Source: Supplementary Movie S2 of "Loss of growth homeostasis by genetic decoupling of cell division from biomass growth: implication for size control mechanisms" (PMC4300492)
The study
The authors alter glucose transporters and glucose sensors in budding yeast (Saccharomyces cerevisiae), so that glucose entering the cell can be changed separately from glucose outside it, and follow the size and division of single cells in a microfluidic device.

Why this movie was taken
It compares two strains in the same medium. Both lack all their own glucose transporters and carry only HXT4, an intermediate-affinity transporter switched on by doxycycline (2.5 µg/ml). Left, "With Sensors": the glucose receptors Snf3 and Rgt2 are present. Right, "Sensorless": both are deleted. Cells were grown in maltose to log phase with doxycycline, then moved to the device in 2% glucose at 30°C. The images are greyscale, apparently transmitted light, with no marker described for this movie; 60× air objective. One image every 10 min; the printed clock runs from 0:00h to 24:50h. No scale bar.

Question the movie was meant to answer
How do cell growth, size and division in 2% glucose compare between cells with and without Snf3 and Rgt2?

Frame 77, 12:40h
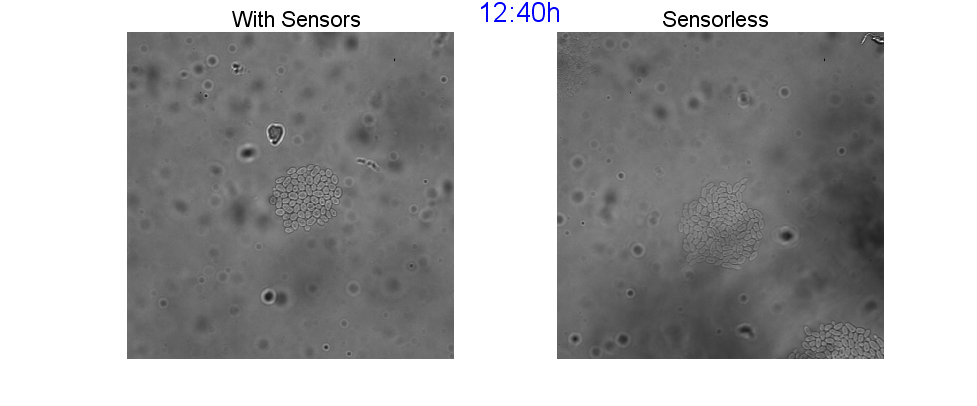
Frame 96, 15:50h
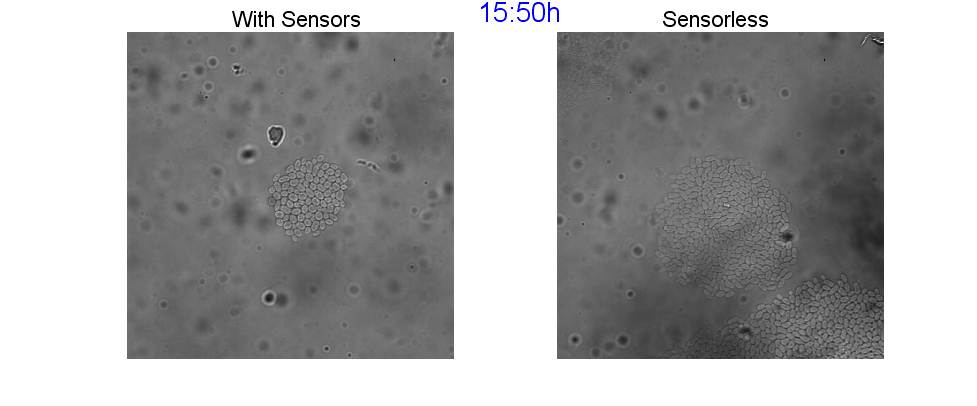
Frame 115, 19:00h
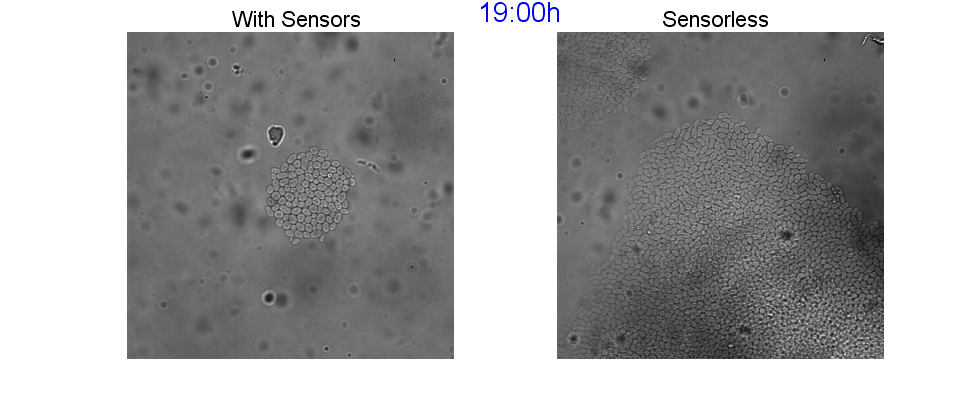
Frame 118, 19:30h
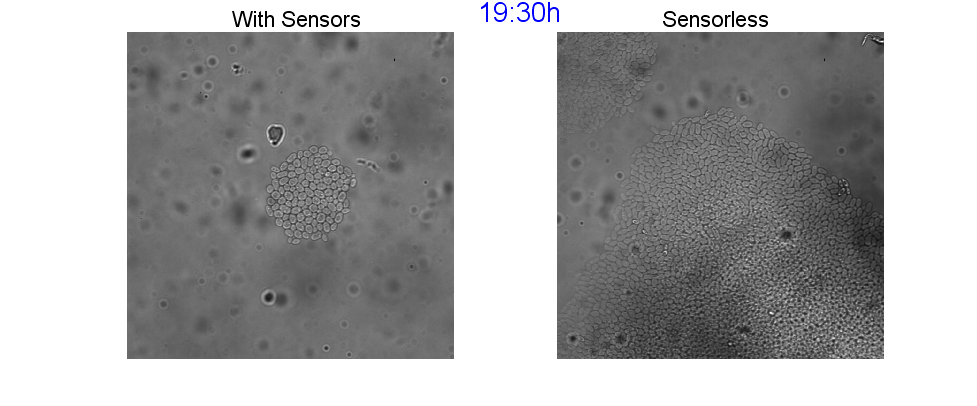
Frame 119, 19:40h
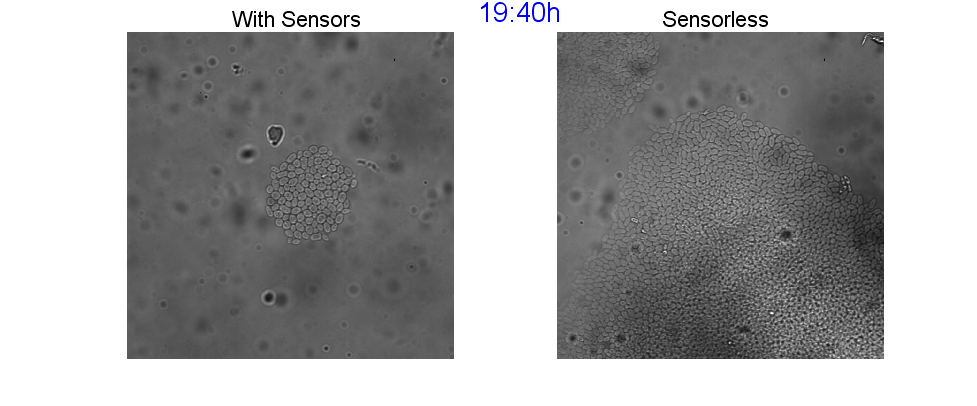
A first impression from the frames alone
The slow-growing cells are the bigger ones, opposite to the usual link between growth rate and size. Seen: while slowing, sensor-bearing cells become about a quarter wider and about 15% larger in outline than fast sensorless cells. If both are roughly rotationally symmetric, volume would differ more than outline, by some 40%. Known: in budding yeast, richer media and faster growth normally go with larger cells at Start. Inference: sensed external glucose may set a large Start size independently of how fast the cell grows, so slow growth and a high size threshold together make passage through Start rare. Alternatives are vacuole swelling or flattening in the chamber.

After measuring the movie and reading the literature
Stalling yeast cells are bigger, as published
In one colony of yeast that can sense abundant glucose but divides more and more slowly, cells became wider and larger than fast-dividing cells without the sensors, an effect this movie was published to illustrate.

First, the limits. Nothing in this movie marks Start, measures mass or volume, or measures glucose influx, and the slow phenotype is one colony. The size difference is seen; its cause is not tested.

The slow, sensor-bearing cells are indeed larger late in the movie. At 22:20h their median outline is 55.6 px2 (n=109) against 47.0 px2 for sensorless margin cells (n=102), and they are 7.46 against 6.10 px wide. Of the 109, 75 exceed the sensorless median and 43 its 90th percentile. Volume would differ by about 48% if cells are round in cross-section. The result holds across border thresholds.

Several measurements narrow the claim. At frame 58 sensor cells were smaller in outline (8 of 31 above the sensorless median), and at frame 77 no different (25 of 54), so the area excess begins by frame 96, not 77. The sensorless median also falls with time. At similar numbers of segmented cells the area gap is only 7%. Sensorless cells are more elongated, so width overstates the difference.

Individuals do enlarge: 56 of 65 tracked adults grew, by a median 11% over ten hours. Among adults of at least 50 px2 their hourly gain was not detectably different from fast sensorless cells (30 of 37 growing against 31 of 41; p 0.90), though the late sensorless sample is only 14 cells. This suggests ordinary enlargement with fewer divisions.

The same strain in 0.1% glucose stays small though crowded (n=195), which argues against flattening by crowding. The 2% panel of Movie S1 is the same footage, not a second example.

All this is the source paper's main result. It states that these cells enlarge until arrest, that sensorless cells are smaller and keep growing, and that the inverse of size and division rate contrasts with wild type. Figures 1, 2B, 3B-E, S4 and S5 plot or show it.

The first reader's mechanism is half supported. Size set by sensed glucose apart from division rate is the authors' claim. A raised Start threshold is not shown; they propose growth outrunning a lengthened cycle, with minimal G1. One caution: Supplementary Figure S12 shows more HXT4 mRNA in the sensorless strain, so the two panels may differ in influx as well as in sensing. Vacuole swelling or diluted cytoplasm, known in other oversized yeast, also remains open.

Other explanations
1. High Start threshold set by sensed glucose (first reader), about 10%. For: large cells dividing rarely. Against: the authors argue cells above threshold have minimal G1 and keep growing. Untested here.
2. Higher glucose influx in the sensorless strain (more HXT4 mRNA) explains its faster division and smaller cells without a direct size signal. About 15-20% as a substantial part of the left-right difference; untested. Fig 1F-K, in strains with no transporters, argues that sensors affect size without it.
3. Age structure: a slow colony holds older cells. Likely contributes: area gap only 7% at similar numbers of segmented cells. The paper excludes cells under 2 h old and still plots the shift.
4. Vacuole swelling or diluted cytoplasm: not excluded; about 15-20% as a substantial part.
5. Flattening or crowding: unlikely; crowded 0.1% cells of the same strain stay small.
6. Shape: sensorless cells are more elongated (1.63 v 1.28), so width overstates the gap.
7. Segmentation or focus bias: unlikely as the whole cause; stable to threshold, and no area excess at frames 58 and 77.

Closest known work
PMC4300492 (source, opened): the nearest; same strain, same movie, same inverse relation of size and division rate. It differs only in mechanism (continued growth over a lengthened cycle, not a raised Start threshold). Nothing in the observation is left as new.

PMC12377586 (passages read): TM6* transport mutant in 2% glucose is smaller than expected from its growth rate; a snf3 rgt2 gpr1 gpa2 mutant still modulates size with nutrients. Same theme, different strains, opposite direction for TM6*.

PMC6386581 (passages read): growth continuing without division gives oversized cells with diluted cytoplasm; forced by cdc28 arrest, not glucose sensing.

PMC4299602 (opening only): size-control mutants separated from mutants whose size changes through growth.

Youk & van Oudenaarden 2009 (cited by the source, not found in search a check, not read).

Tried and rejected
Over-splitting segmentation and whole-panel statistics discarded. Movie S1's 2% panel rejected as a repeat: same footage. Crowding tested with 0.1% cells and not supported. Faster enlargement of individual sensor cells tested: not detected. A first tracking run mixed in cells still finishing growth, and its late sensorless part did not finish; it was rerun with a 50 px2 cut and the late part, which keeps only 14 late sensorless cells. Size at bud emergence not measured: cells are about 7x10 px with no marker.

